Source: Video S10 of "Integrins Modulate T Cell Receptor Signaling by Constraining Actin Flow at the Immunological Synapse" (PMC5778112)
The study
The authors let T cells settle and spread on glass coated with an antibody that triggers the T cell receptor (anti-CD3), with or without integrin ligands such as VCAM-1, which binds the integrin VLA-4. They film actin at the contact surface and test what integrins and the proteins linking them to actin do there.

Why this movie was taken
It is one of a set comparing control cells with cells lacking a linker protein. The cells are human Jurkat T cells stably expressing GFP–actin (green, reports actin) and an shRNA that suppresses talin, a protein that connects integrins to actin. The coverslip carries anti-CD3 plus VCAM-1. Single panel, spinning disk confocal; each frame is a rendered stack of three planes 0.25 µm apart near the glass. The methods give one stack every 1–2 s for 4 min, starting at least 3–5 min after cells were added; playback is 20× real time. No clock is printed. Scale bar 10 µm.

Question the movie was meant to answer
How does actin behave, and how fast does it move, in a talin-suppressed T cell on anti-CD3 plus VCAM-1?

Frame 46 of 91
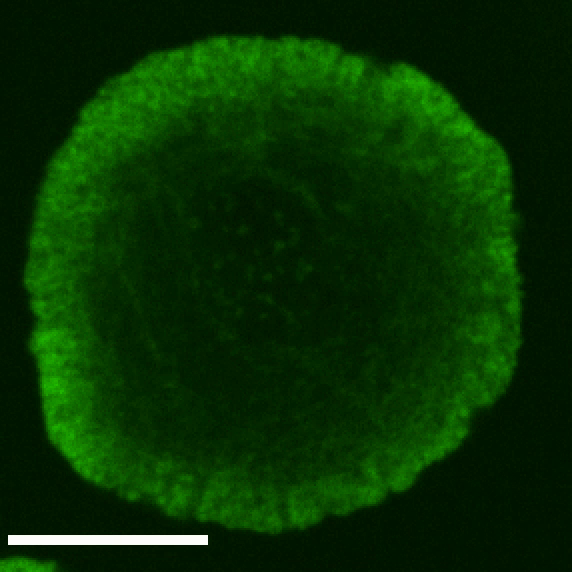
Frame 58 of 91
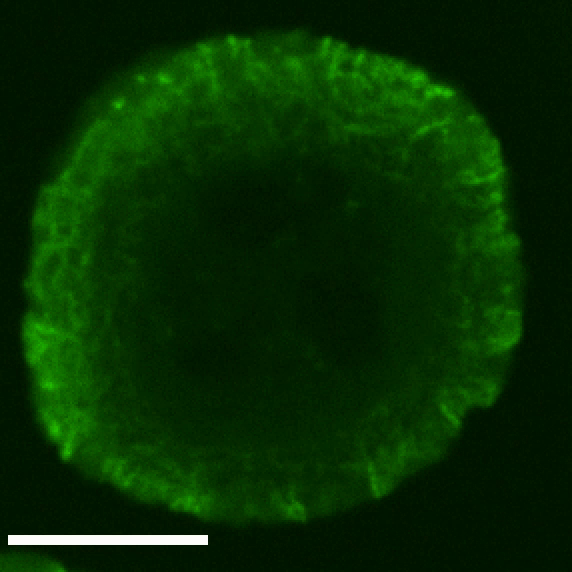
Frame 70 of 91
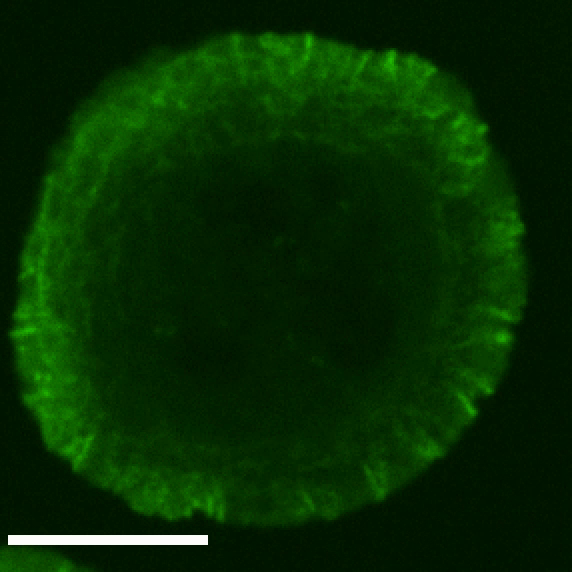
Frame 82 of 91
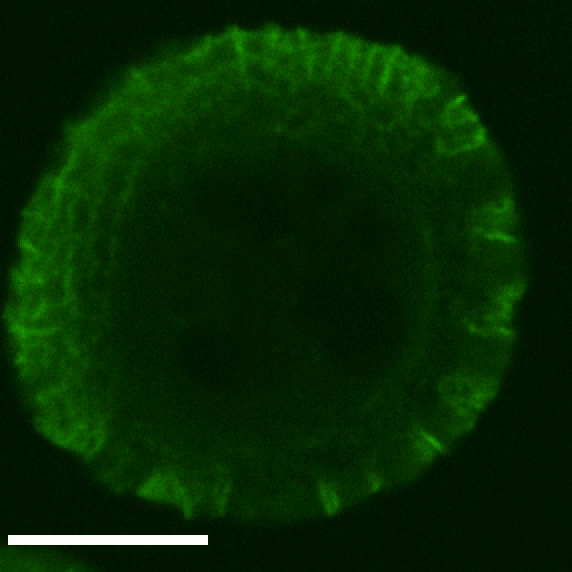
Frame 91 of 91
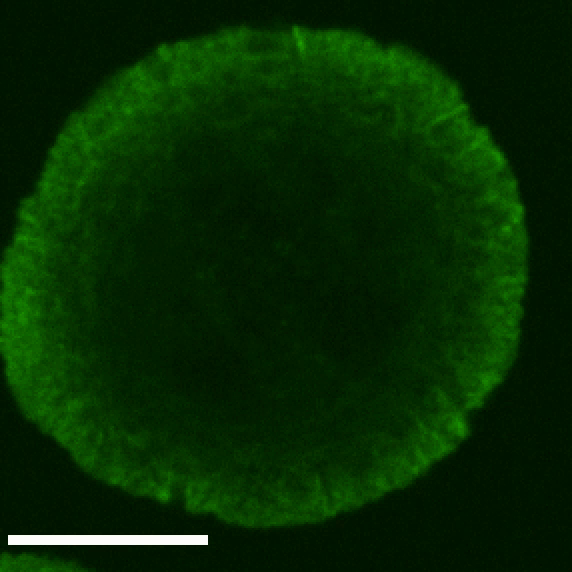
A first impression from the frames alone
A retraction notch seems to become a long-lived radial actin structure at the same place on the rim. A sharp indentation is present by frames 46–49. A bright bundle borders it by frames 52–58, and the notch then fills with dim lamella. Bundles or wedges remain at nearly the same angular position through frame 85, with coarse streaks still there at frames 88–91. Material flowing at 0.1 µm per frame should clear a 2 µm zone in about 20 frames, so a structure seen for 30–40 frames must be renewed or pinned. The notes treat the notch as temporary, but the site may keep a memory as a fold, adhesion or assembly focus.

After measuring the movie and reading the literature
Edge notch: no single lasting structure follows
A dent in the rim of a spreading T cell and the bright actin ribs beside it are real, but tracking shows several separate ribs rather than one lasting structure, and tests in this one cell did not show that dents seed ribs.

The tests that would show what the ribs are cannot be run: there is no membrane, myosin or z signal. The matched control (S9) was only viewed. What follows concerns one notch in one cell.

A T cell spreading on anti-CD3 and VCAM-1 keeps a rim of inward-flowing actin. The first reader saw a dent at the lower right become a long-lived radial rib and proposed a site memory.

The dent is real. It opens at 33-37 degrees near frame 44, is deepest at frames 59-61 and closes by about frame 67. It is deep by one measure (top tenth of retractions) and middling by another (5th of 8 lasting notches).

The single lasting structure is not there. Four tracks share the region: one on the lower lip (frames 48-61), one begun on the other lip (59-77), its neighbour (63-86), and one about 2 um away (70-91). The second drifts into the notch angle, so two ribs in relay sit near it for frames 48-78, but at frames 80-84 none lies between 34 and 44 degrees.

Some of the change is optical. A neighbouring cell loses and regains sharpness with this one; at frames 36-41 and 85-88 the whole rim brightens and coarse ribs give way to fine texture. The filling of the dent is only partly explained this way: closure starts at a small brightness jump (frames 61-62) but the edge then advances about 0.4 um over several frames.

Do notches predict ribs? In this cell the delayed correlation is negative at 5-10 frames and near null at 20-30; an injected link was recovered. Against my reading, 7 of 8 lasting notches were followed by above-median rib signal at the same angle, average percentile 66-67. With so few, partly neighbouring notches this is weak. About 21 rib peaks per frame make a nearby rib likely anyway. In other movies a clear excess after notches appears in 1 of 4 tested, the vinculin-suppressed cell; S1 and S2 are positive without a clear direction in time.

I therefore read a local retraction with separate drifting ribs, about 70% likely, leaving 12% for site memory. Renewal of ribs at their tips is inferred. The nearest paper opened, PMC7296148, describes drifting and fusing radial bundles in fibroblasts. The source text passages and Figures 1, 7 and 8 report flow and signalling, not notches or ribs; Figures 2-6 were not opened.

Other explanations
1. Site memory (fold, adhesion or assembly focus): about 12%. For: two ribs in relay near the notch f48-78, 7 of 8 notches above the median, possible return of a notch at f86-90. Against: separate births, gap at f80-84, negative delayed correlation, ribs common everywhere.
2. Focus alone: about 8%. For: whole-rim switches at f36-41 and f85-88, with the neighbour; closure also begins at a small whole-rim jump at f61-62 (median 72.8->79.4, CV 0.172->0.144), when the neighbour gradient hardly changes (0.76->0.80). Against: the notch grows smoothly f44-60 and its edge returns over several frames to f67.
3. Rib convergence and fusion as the main event: about 10%. For: two ribs loop into a wedge at f76-85; fusion is known elsewhere (PMC7296148). Against: does not explain the notch.

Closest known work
PMC7296148 (opened, passages) is the nearest: radial actin bundles in disk-shaped fibroblasts drift sideways, meet and fuse, and meet 'actin folds'. Same: sideways drift and joining of radial bundles in a round cell. Differs: fibroblasts on fibronectin, no notch-then-bundle test. What is left as new is only one description in a talin-suppressed Jurkat cell; no new rule.
PMC5778112 (source, opened, passages): flow rates, not ribs.
PMC8553091 and PMC2535565 (openings only, checks, not opened): microspike model; flow and adhesion.
Periodic edge contraction (Giannone) is recalled, not found in the searches, so a lead only.

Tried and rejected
Earlier statements withdrawn on rechecking: (a) that the retraction's depth lies between the 75th and 90th percentiles; it is above the 90th. (b) That 82% of angles with a 0.3 um retraction proves it ordinary: troughs at several angles (45 and 63 deg, f37; 63 deg, f85) fall just before refocusing, so that count is inflated. (c) That the same edge cycle recurs at 33-36 deg: the bright band flows in again at f16-30 and f67-80, but the edge is not retracting then, and only one trough of 0.3 um or more is found at 34 deg. (d) That rib lifetimes rule out a talin-specific effect: medians are 8-9 frames in all 5 movies, even S2 where ribs are not clear by eye, so the metric does not separate ribs from texture. Tracks of 30 frames or more: 9 of 176 (S10), 7 of 176 (S8), 11 of 154 (S1), 3 of 282 (S11), 8 of 174 (S2). S8 and S1 lack VCAM-1. (e) That bright rim precedes notches here: z 5.3 at -5 in a check, but p 0.118 in a check.
Lag-0 correlations change sign with edge method and are not used. S11's static column near 95 deg was excluded as a check. Delayed values against 'S11 only': S1 z 3.4, 2.5 at +5, +10 (but -0.088 at +10); S2 z 3.2, 3.2 (0.143). Frame interval unknown.

